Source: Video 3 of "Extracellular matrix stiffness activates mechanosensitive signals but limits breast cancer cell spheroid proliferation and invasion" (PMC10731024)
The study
The authors embed spheroids of human breast cancer cells in 3D collagen I gels, stiffened to different degrees with the crosslinker ribose (0, 50 or 200 mM; about 0.2, 0.4 and 1.2 kPa), and test how matrix stiffness affects signalling, growth, invasion and the actin cytoskeleton.

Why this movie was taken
It is one of three live movies (Videos 1-3) of HCC1954 spheroids expressing LifeAct-GFP, which labels F-actin (shown in grey), in 0, 50 and 200 mM ribose gels. From the file order this is probably the 200 mM gel, the stiffest, but neither caption nor frames confirm it. Single panel, one spheroid; the collagen is not shown. The methods describe spinning disk imaging with a 40x water objective about 24 h after embedding, every 5 min for 30 min, but the file has 41 frames, so the true interval is unsure. No clock or scale bar is visible.

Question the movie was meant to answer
How is F-actin organised in the spheroid, especially at its edge, and how does it change over time in a gel of this stiffness?

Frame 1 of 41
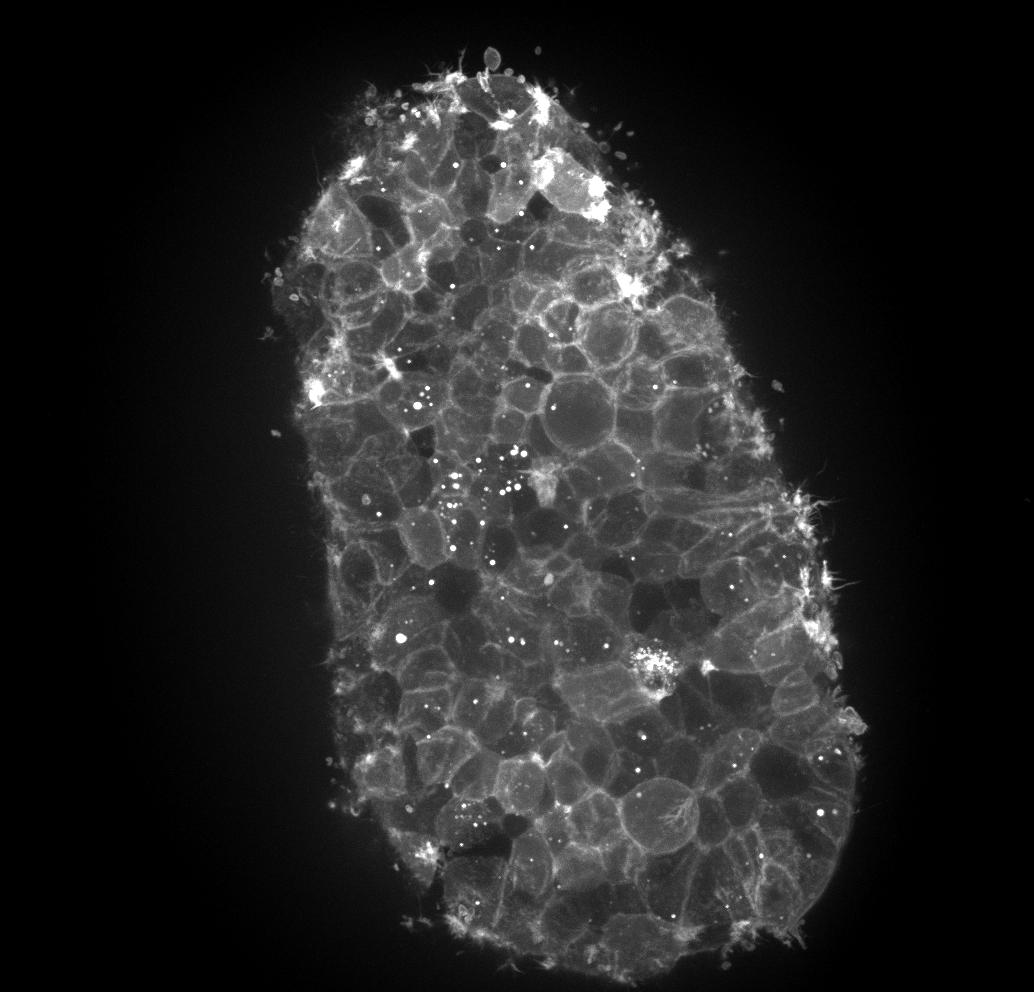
This is a compact cluster of HCC1954 cells, a HER2-amplified breast cancer line, confined in collagen I. LifeAct-GFP binds F-actin, the polymer that supports each cell's cortex, braces its junctions and, with myosin II, generates force. In other systems, edge cells grip collagen through integrins, and the resistance they feel feeds back on actin assembly and contractility. Ribose crosslinking raises that resistance, probably to its highest level here, and the movie asks how the edge responds.

The spheroid is cohesive, with no multicellular strand invading the gel. Inside, cells are packed with little space between them, and thin cortical F-actin outlines their contacts as a polygonal mesh. A few large, nearly circular cells may be rounded for mitosis, though no chromosome marker confirms this. F-actin is richest at the matrix-facing surface, in dense patches and short, filopodia-like spikes; one lower flank is smooth except for a single faint spike, so protrusion is uneven. Some edge cells also contain long bundles running toward the boundary, possibly contractile. Wholly bright cells probably express more reporter, so their brightness need not mean more actin. The round interior puncta could be vesicles or reporter aggregates, and the small bodies outside are probably shed cell fragments. One frame cannot show which protrusions are active.

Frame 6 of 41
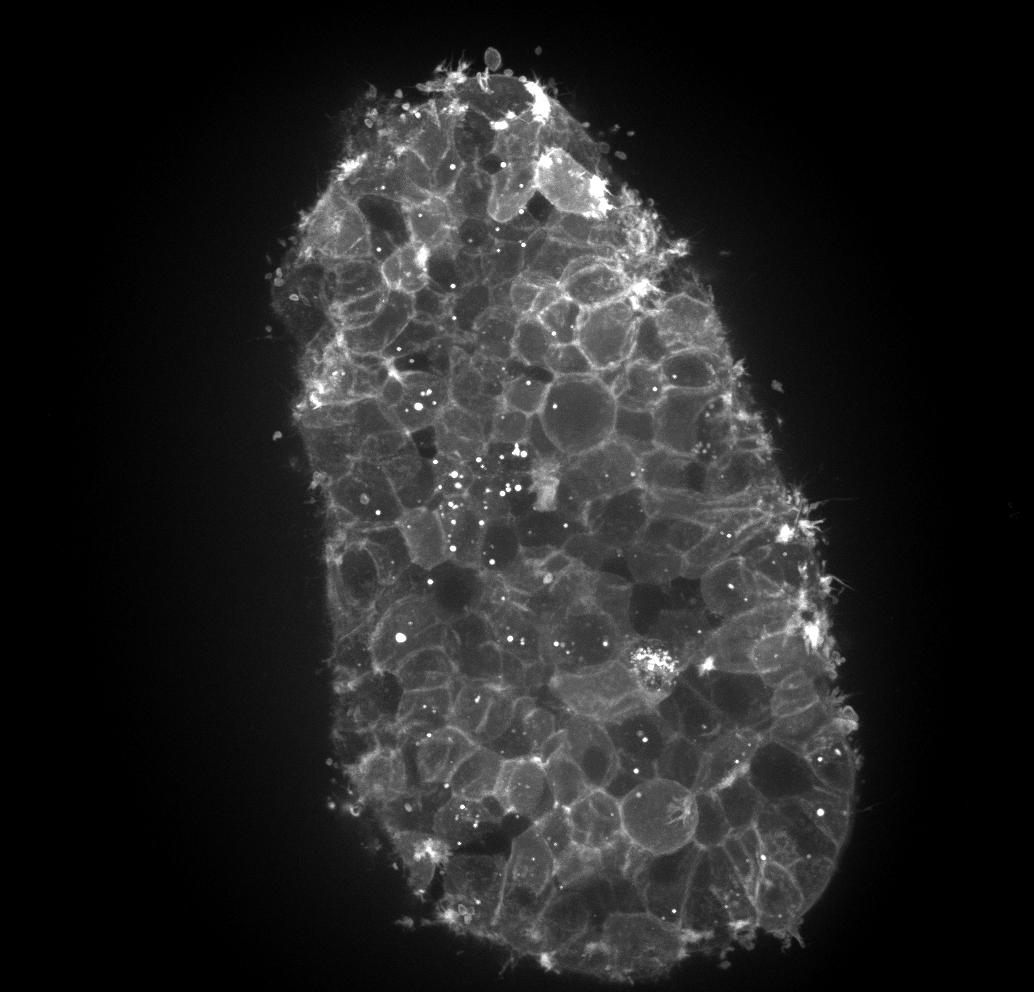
The edge cells are rebuilding their actin in place, without yet moving outward: the spheroid's outline holds while F-actin is redistributed along it. The dense patch on one upper flank loses its solid mass and becomes star-shaped, a patch on the opposite flank fades, and a compact focus gathers beneath the spikes where the long bundles end. Local loss and gain together argue against simple bleaching, and probably reflect local assembly, disassembly and myosin contraction, although patches shifting in depth would look similar. The lone spike on the smooth flank strengthens and then thins again, so that flank is not wholly quiet. If these spikes engage collagen, they may be testing it without gaining ground.

Inside, most junctions keep their neighbours, but their actin is being redistributed. A contact beside the lower large round cell turns from a thin line into a bright streak, and one between upper cells on the flank opposite the fraying patch also brightens, while a bright interior contact lower on that side dims; this suggests local tension adjustment. The large round cells stay round; in the lower one, a fan of filaments draws into a shorter, denser tuft at the cortex, so its internal actin is also turning over.

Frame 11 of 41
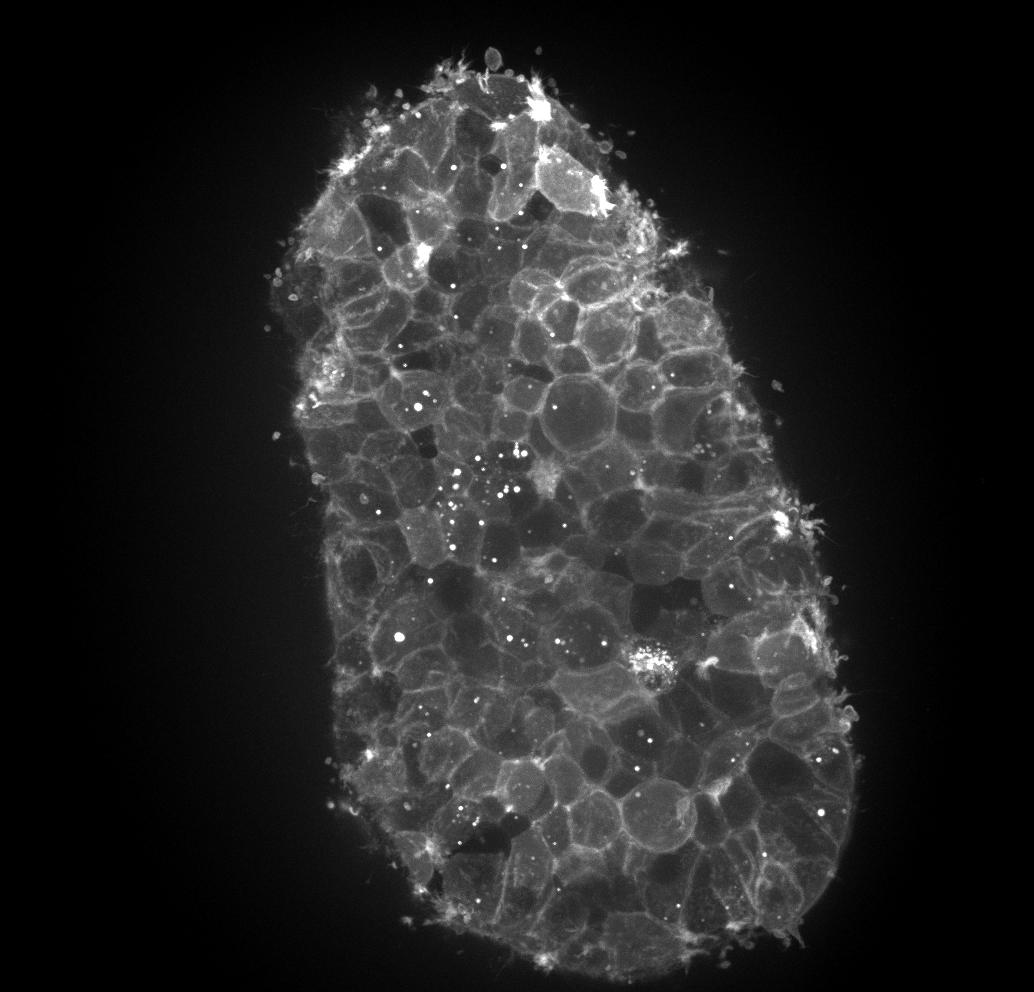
The edge cells keep turning over their F-actin without gaining ground, and some patches now look short-lived. The star-shaped patch on the upper flank steadily breaks up into fine streaks, while spikes just outside it persist. Lower on the same side, a solid focus loosens into fibres. Between them, where the long bundles end, the opposite happens: the focus gathers more F-actin and draws in. If these patches are adhesion-linked, the cells are probably building grip at one site while releasing it at another, although movement out of the focal plane could contribute. Some of the long, thin spikes nearby are lost or shortened, yet the long bundles behind them remain, so the internal bundles outlast the protrusions.

Inside, junctions also load unevenly. The contact between upper cells on the opposite side thickens into a dense patch, and the streak beside the lower large round cell gathers into a wedge where cells meet; the small cells near the upper flank strengthen their contacts only modestly. These gains suggest local junctional tension or assembly, while the bright interior contact lower on the opposite side keeps fading. A deeper columnar actin mass shrinks to a compact tuft. The large round cells neither elongate nor furrow, so mitosis remains unproven; in the lower one, the filament tuft has condensed into a patch against the cortex.

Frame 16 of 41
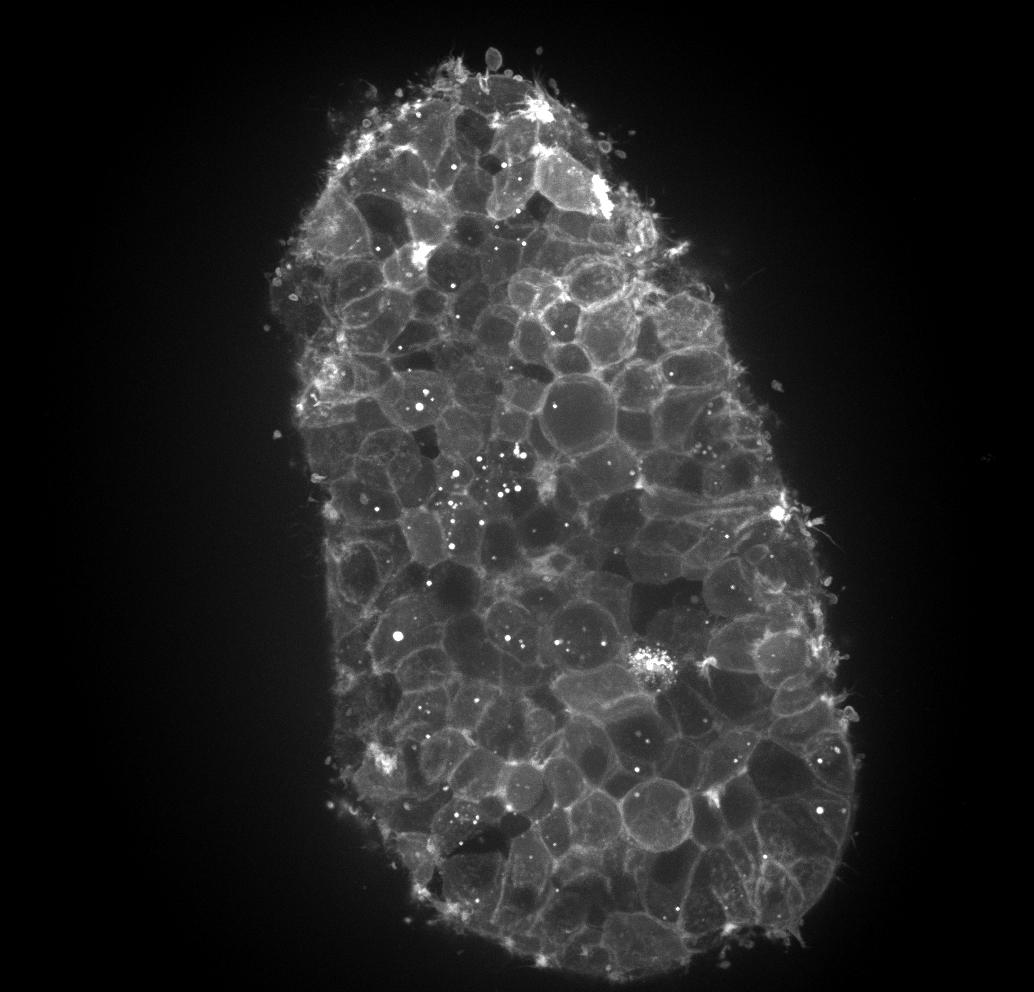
The edge cells are both gathering and dispersing F-actin, and the clearest compaction is where the long internal bundles meet the matrix-facing surface. There, the ragged focus tightens steadily into a compact spot while its total signal slips slightly, and the bundles stay attached. Existing filaments being drawn together fits this better than new assembly, perhaps by myosin against an anchored site, but neither myosin nor collagen is visible. The spikes beyond it thin out, leaving one long, fine protrusion. Lower on that flank, the loosened fibres keep fading; on the opposite flank, a dense patch builds within a surface cell, probably through new local assembly. Near the tip, one solid patch frays into a star, while actin on the neighbouring shoulder spreads into a chain along the boundary. The outline still does not advance, so this remodelling has not become invasion.

Inside, small cells near the upper flank keep strengthening their contacts, and the dense patch on the opposite side's upper contact holds. The lower large round cell stays round as its cortical patch thins and breaks up, again without a furrow.

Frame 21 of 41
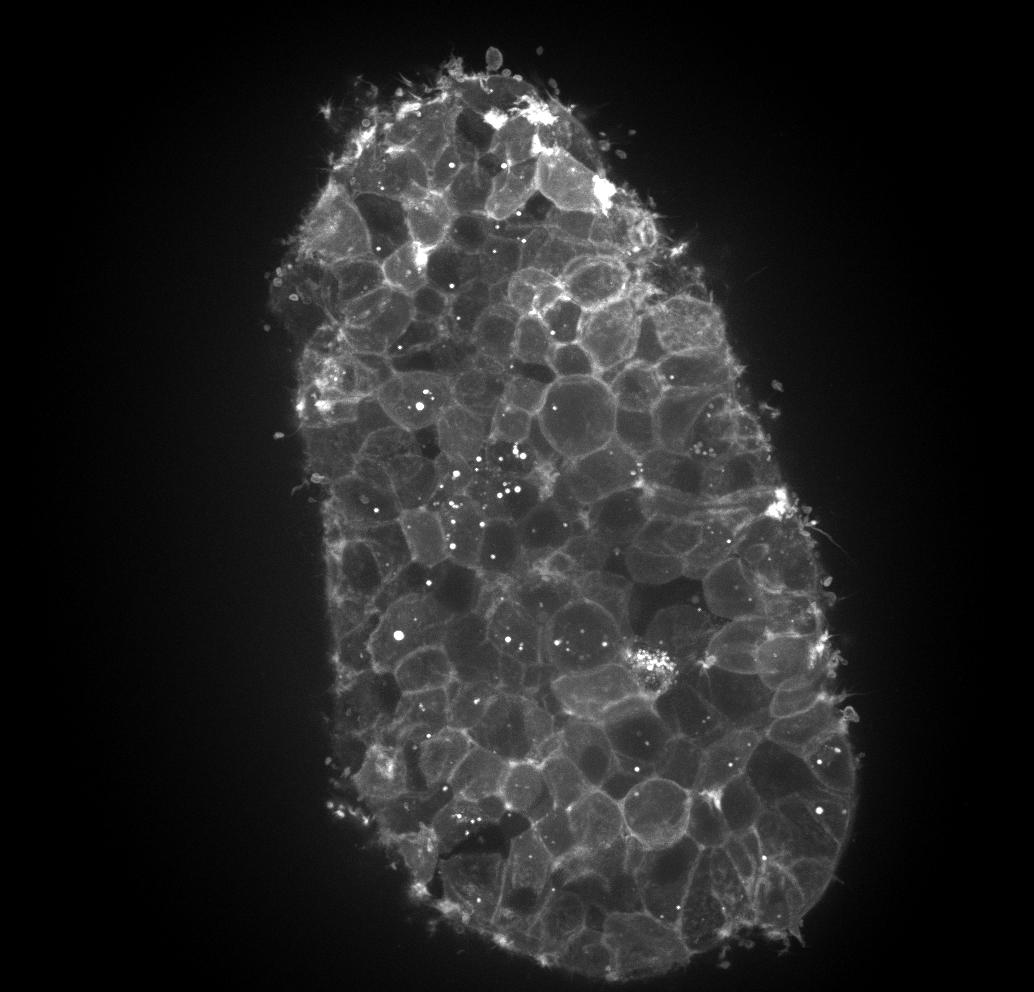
The edge cells build up F-actin most clearly near the tip, and the focus on the bundle flank grows as well. Just behind the tip, a small actin spot grows into a dense patch, mostly in the second half of the interval, and the neighbouring star fills into a broader mass. Actin on the adjoining shoulder gathers into thicker segments, with a small spiky cluster appearing just outside. This suggests renewed local assembly, perhaps at matrix contacts, though material entering the focal plane could contribute. Where the long bundles end, the compact focus stays tight, gains roughly a third more F-actin signal and sends a short arm along the surface. The fine protrusion beyond it lengthens too. Compaction at this site has therefore given way to assembly rather than release, on a still-anchored bundle. The outline still does not advance.

Inside, a bright patch on the upper opposite side narrows to a streak along a contact, while the small cells' strengthened contacts largely hold. The lower large round cell loses its distinct cortical patch, and its cross-section becomes smaller, while its outline stays round with no furrow. It could be changing shape, or the focal plane could be moving along it.

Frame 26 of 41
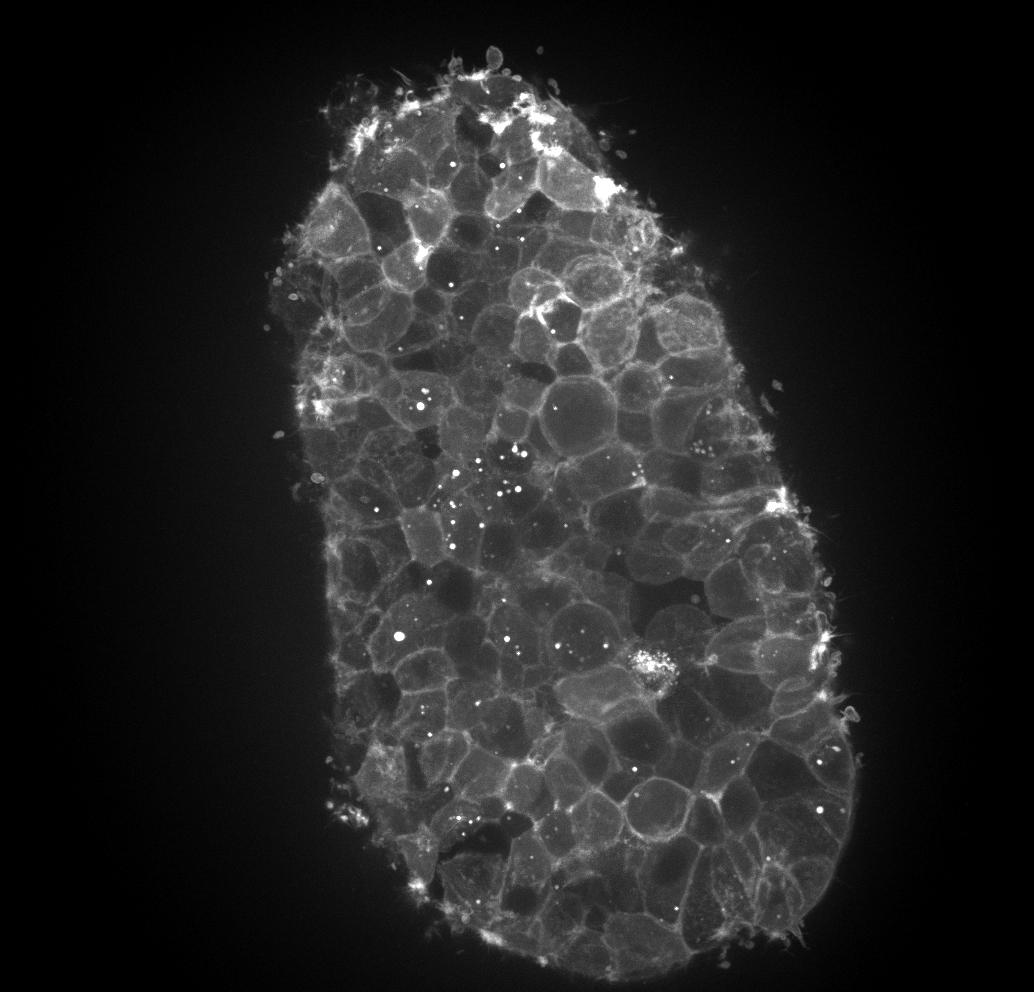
The strongest F-actin gain has moved inside the spheroid, to the group of small cells near the upper flank. Along the contacts around one small dark cell, F-actin builds over successive frames from a thin outline into thick, branching streaks, while neighbouring cells keep their places. Local assembly and bundling, probably with myosin tension, would reinforce these junctions, although a protrusion sliding between cells could look similar.

At the edge, turnover continues without advance. The dense patch just behind the tip spreads into an irregular mass and its star-shaped neighbour breaks up, so that build-up was also temporary; the surface-cell patch beside them persists. On the long-bundle flank, the bundles still meet a bright focus, but the fine protrusion beyond it is largely lost, again less durable than the bundles. Farther down, edge actin gathers into a sharper streak.

The lower large round cell gains F-actin along part of its cortex while its cross-section shrinks further and one side begins to flatten into a corner against its neighbours. It does not furrow, so this is not evidence of division, and it is no longer simply a round cell.

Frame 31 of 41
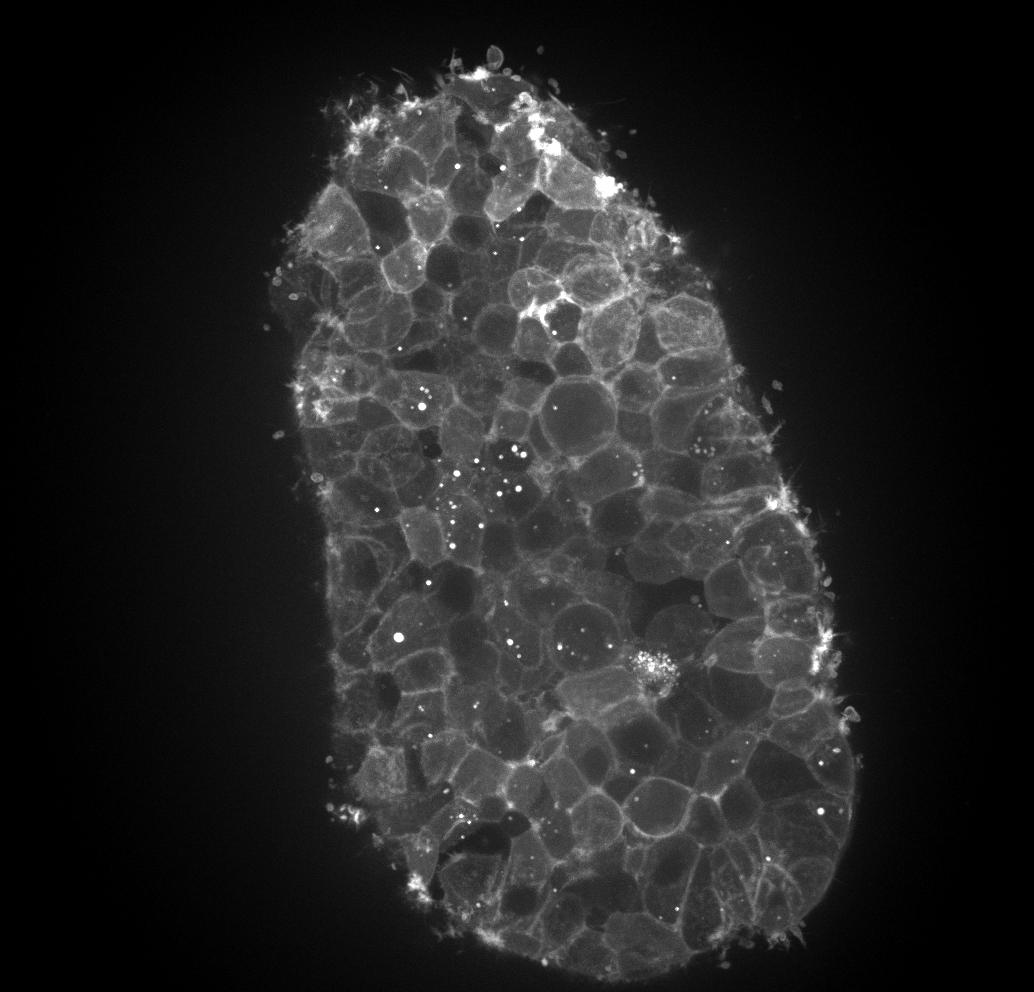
The spheroid interior now shows contacts with opposite fates. Around the small dark cell near the upper flank, the thick branching F-actin persists and gathers mainly on one side, so that reinforcement is holding. Across the spheroid, the bright patch at a contact between upper cells fades, fastest midway through the interval, leaving a thin continuous cortex. The wedge beside the lower large round cell dims as well. In both places the cells stay joined, so the extra actin was probably a temporary load on intact junctions, although it may have left the focal plane.

At the edge, the mass behind the tip condenses into compact clumps while the surface-cell patch persists. Where the long bundles end, the focus spreads and weakens as a fresh actin streak forms farther along the same edge, so surface actin is reappearing beside the old site. The dense streak on the opposite shoulder breaks into fine spikes and shifts slightly outward with the boundary there, a small local bulge with no cell leaving. A lower patch on that side also gains F-actin.

The lower large round cell becomes slightly angular against its neighbours, with no furrow, which weakens the case for mitotic rounding.

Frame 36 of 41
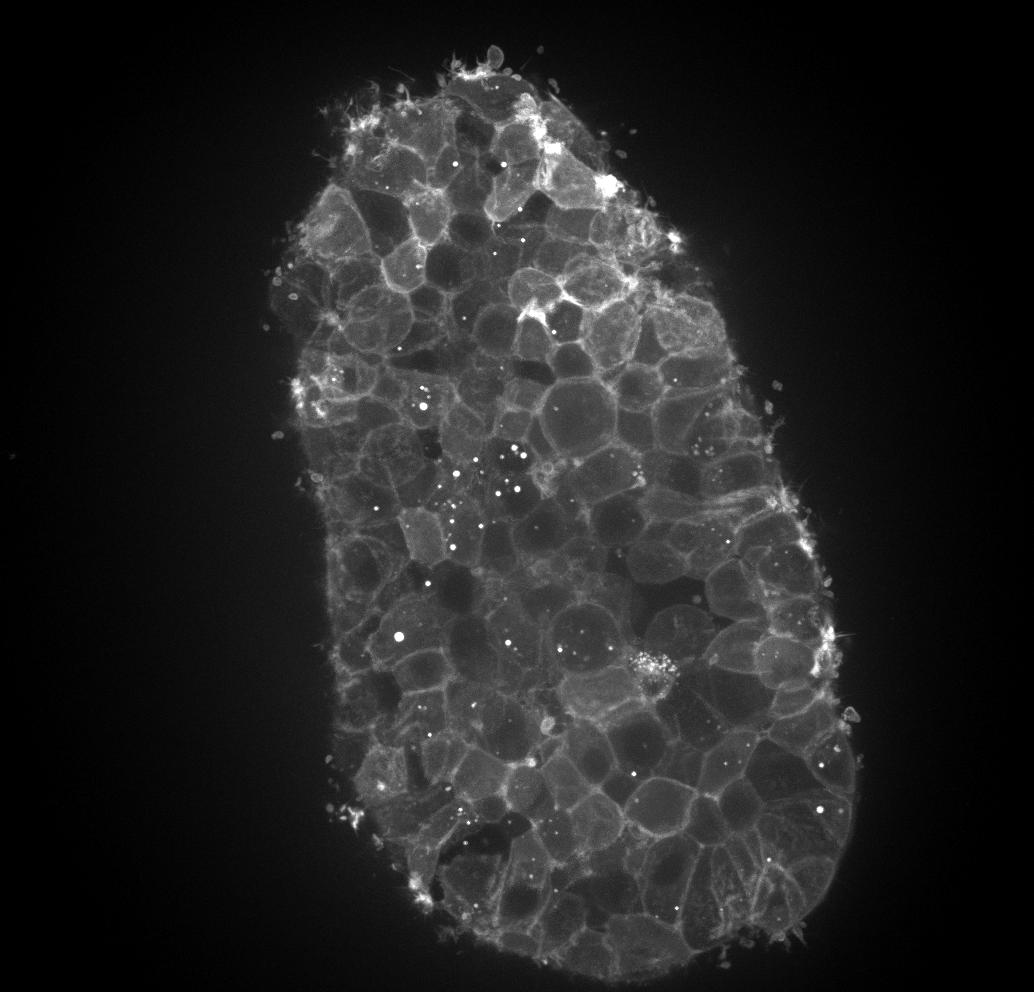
The bundle-flank edge loses its actin focus as the neighbouring edge gains one. Where the long bundles end, most of the focus disappears over the first part of the interval, while the bundles splay but persist. The streak just below dims as well, and then a denser one builds still farther along the surface. The cell edge is probably dismantling one actin site and assembling others nearby, and the bundles do not need a bright focus to remain in place.

Inside, the small-cell group near the upper flank is reorganising its reinforced junctions. Around the small dark cell, the branching F-actin draws into a compact wedge on one side and a narrow band meeting a neighbouring vertex. The adjoining oval cell gains a sharper F-actin outline, especially at its edge-facing corner. The neighbours stay joined, so load may be passing along connected junctions, which favours junctional remodelling over a protrusion sliding between cells.

Farther out, a ragged clump of F-actin gathers against the inward-facing corner of a surface cell and blurs that part of its outline, while the cell keeps its place. Just above it, a small edge focus thickens into a star-like patch. The patch in the surface cell behind the tip also persists. The shoulder near the tip edges slightly farther out, but elsewhere the outline holds.

